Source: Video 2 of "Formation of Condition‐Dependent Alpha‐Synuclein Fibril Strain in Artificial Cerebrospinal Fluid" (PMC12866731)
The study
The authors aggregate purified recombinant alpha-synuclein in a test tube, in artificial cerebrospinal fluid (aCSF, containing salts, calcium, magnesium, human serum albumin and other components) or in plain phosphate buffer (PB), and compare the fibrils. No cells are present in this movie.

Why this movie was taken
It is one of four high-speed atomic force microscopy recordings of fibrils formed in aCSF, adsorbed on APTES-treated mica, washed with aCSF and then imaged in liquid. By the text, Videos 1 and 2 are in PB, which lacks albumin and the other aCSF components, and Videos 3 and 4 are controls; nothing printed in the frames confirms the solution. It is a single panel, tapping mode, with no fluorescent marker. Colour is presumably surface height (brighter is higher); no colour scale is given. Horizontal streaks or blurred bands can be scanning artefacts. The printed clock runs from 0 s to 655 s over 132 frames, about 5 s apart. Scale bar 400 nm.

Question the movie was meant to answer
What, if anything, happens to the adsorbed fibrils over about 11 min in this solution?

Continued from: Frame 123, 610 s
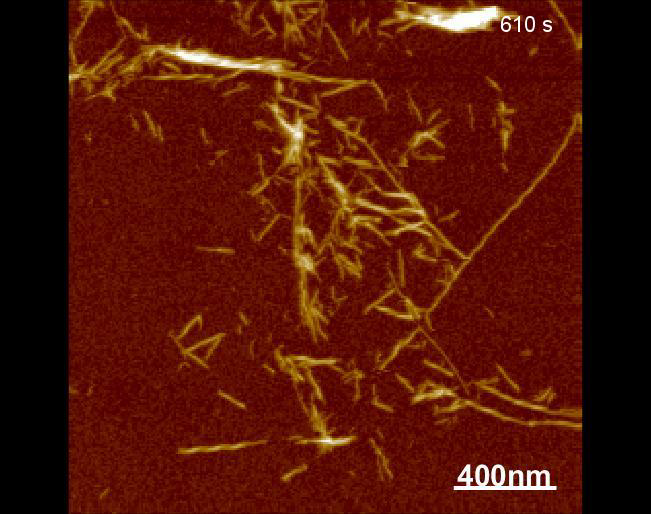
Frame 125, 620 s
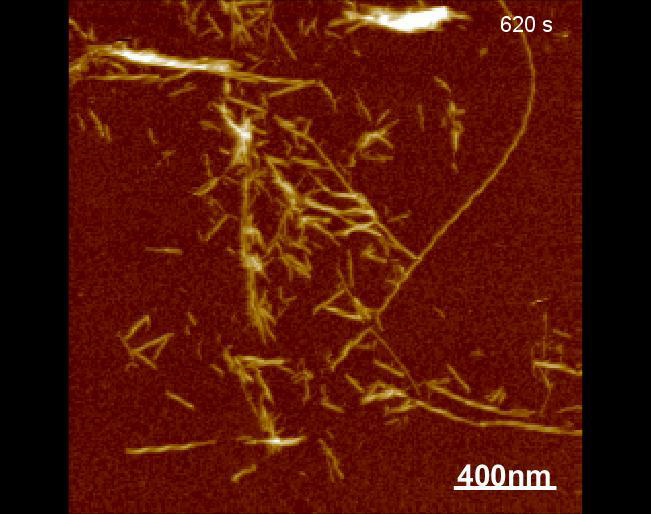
The fibrils did not visibly rearrange over these 10 s. The field slid sideways by about 200 nm partway through the 615 s scan, so the apparent cut through the central mass and the long filament at that moment was not breakage. By 620 s both are whole again.

The shift also brings the long filament's upper bend back into view. It is one continuous curve down to its side branches, so the cross-beta core has stayed intact along the visible length after more than 10 min without the aCSF components. The rods crossing beside it, the central mass, the vertical bundle and the splayed spindle-shaped bundle keep their shapes and contacts, so the surviving attachments tolerated another scan disturbance.

The rods and thin strand beyond the lower paired strands have returned to the field after several minutes outside it, in much the same arrangement as in the first minutes, so they too lasted. A small streaked particle just above the thin strand was not there before. It lies about 90 nm beyond the last position of the mobile fragment, so it is probably that fragment, pushed along the mica and still poorly held. The upper left bundle is now partly cropped, and further loosening there cannot be judged.

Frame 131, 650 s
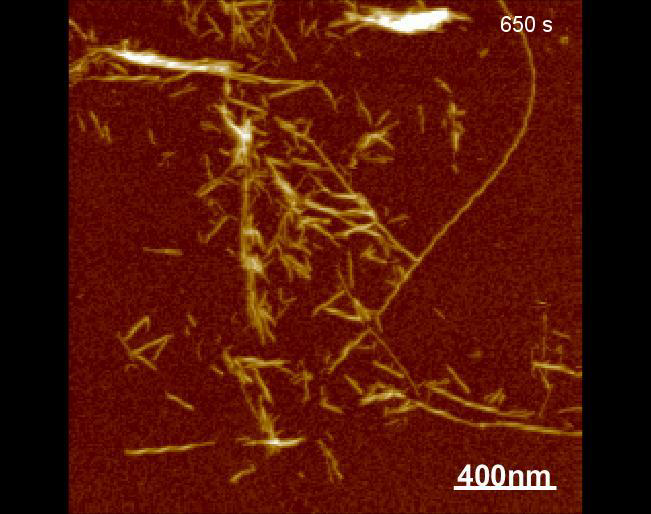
The fibrils are in another quiet spell, with no clear release, breakage or growth over these 30 s. Once a drift of a few nanometres is allowed for, the long filament, the rods crossing beside it, the central mass, the vertical bundle and the splayed spindle-shaped bundle all keep their lengths and contacts.

The one restless piece is the tiny particle above the thin strand, probably the fragment that moved across the mica earlier. It is compact from 625 to 635 s, streaked from 640 s, and only a streak at 650 s. It stays within a few tens of nanometres of one place, so it is rocked by the tip but not yet lost.

The steady rod lengths have a limit as evidence. Alpha-synuclein layers are about 0.5 nm apart in known fibril structures (PMC6127345), so losing ten or twenty layers from an end could go unseen here. Rapid disassembly is excluded, but slow erosion is not.

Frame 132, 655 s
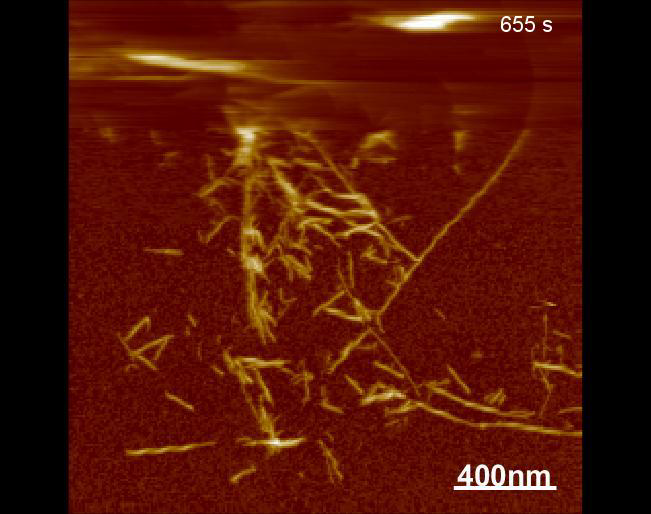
The fibrils did not visibly change over these last 5 s. Across the upper quarter of the field, the tip probably lost proper contact, so the tallest bundles still register as smears while low rods vanish. The fading follows the scan lines and affects every low fibril at once, so it is not dissolution. The long filament's bend can still be faintly traced there, but the upper arms of the branched cluster and the top of the spindle-shaped bundle cannot be judged.

In the clean area, the rods crossing beside the long filament, the vertical bundle and the lower rods keep their lengths and contacts. The restless particle above the thin strand is imaged again as a short streak, so it has not left.

Over 11 min, therefore, the cross-beta filaments mostly persist without the aCSF components, while weak lateral and surface contacts give way in bursts. Reduced bridging by ions or albumin may contribute, but this movie cannot separate it from tip force; comparison with the control recordings could.

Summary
Alpha-synuclein fibrils are held together at two levels. Hydrogen-bonded cross-beta cores run along each filament, while weaker lateral contacts join filaments into bundles and surface contacts bind them to the mica. In this movie almost all clear change occurs at the weaker level, in steps. In the first 80 s, crowded parts shed pieces, and a 190 nm rod leaves the central mass and probably resettles nearby. Further losses follow at 90–110 s (fan and base of the vertical bundle), 145–150 s (an arm of the central mass) and 175–185 s (a rod crossing). At 225–245 s the spindle-shaped bundle splays. From 300 to 495 s the thick upper left bundle opens into thin strands, and by 460 s a branched cluster has lost an arm. Later events are smaller. A few fragments land on bare mica; some stay, while one is moved roughly 250 nm by 620 s, probably by the tip. The long filament (about 1.6 µm in view) and most isolated rods persist with no resolvable shortening. One short rod is an exception, going from about 150 to 105 nm in two steps, at 145–150 and 255–280 s. No growth is established.

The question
Partly answered. Over 11 min the adsorbed fibrils neither dissolve nor visibly grow; their bundles lose pieces and splay in bursts while individual filaments mostly persist. Comparing 70 with 85 s shows the displaced rod, 220 with 245 s the splayed spindle-shaped bundle, and 290 with 495 s the opened upper left bundle. The cause is not shown. Tip streaks accompany many events. Of the fibril area, about 1% is lost per 150 s, much like Videos 3 and 4, the stated controls (about 1.4 and 0.7%), whereas Video 1, said to be in the same PB, loses about half and is streaked throughout. These fields differ in zoom and fibril density, and tapping force is unknown. So this movie alone gives little evidence that PB weakens the fibrils, and the printed frames do not confirm the solution. The kinks at 75–80, 410 and 615 s and the faded top at 655 s are scanning effects. Erosion below about 10 nm per end would be missed.

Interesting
1. Bundle opening may spread from site to site. The upper left bundle loosened repeatedly between 300 and 495 s, suggesting that each lost rod exposes the next. Calcium can cluster mature fibrils (PMC5789889), so its absence could help. Confidence is moderate for the sequence, low for cooperativity. Test: record many bundles at several tapping forces, with and without calcium or albumin.

2. Shed rods can rebind. The 190 nm rod reappeared within one scan at 75 s, another piece settled by 170 s and another by 345 s. Bundles, and perhaps snapped rods, might supply short fibrils; in other work, fragments of 50 nm or less seed most efficiently (PMC9138312). Confidence is moderate for rebinding; seeding is a guess. Test: collect the released material and run seeded thioflavin T assays.

3. More than one fibril form may coexist. The long filament has a shallow height repeat of about 75 nm, seen in several separate periods of the movie, whereas one straight rod below the network has a deeper repeat of about 90 nm along part of its length, as if twisted or paired. Published polymorphs repeat at 92 and 46 nm (PMC6127345). Confidence is moderate for the two repeats and low for separate structures, because resolution and tip shape limit this. Test: measure height and pitch at higher resolution, then determine structures by cryo-EM.

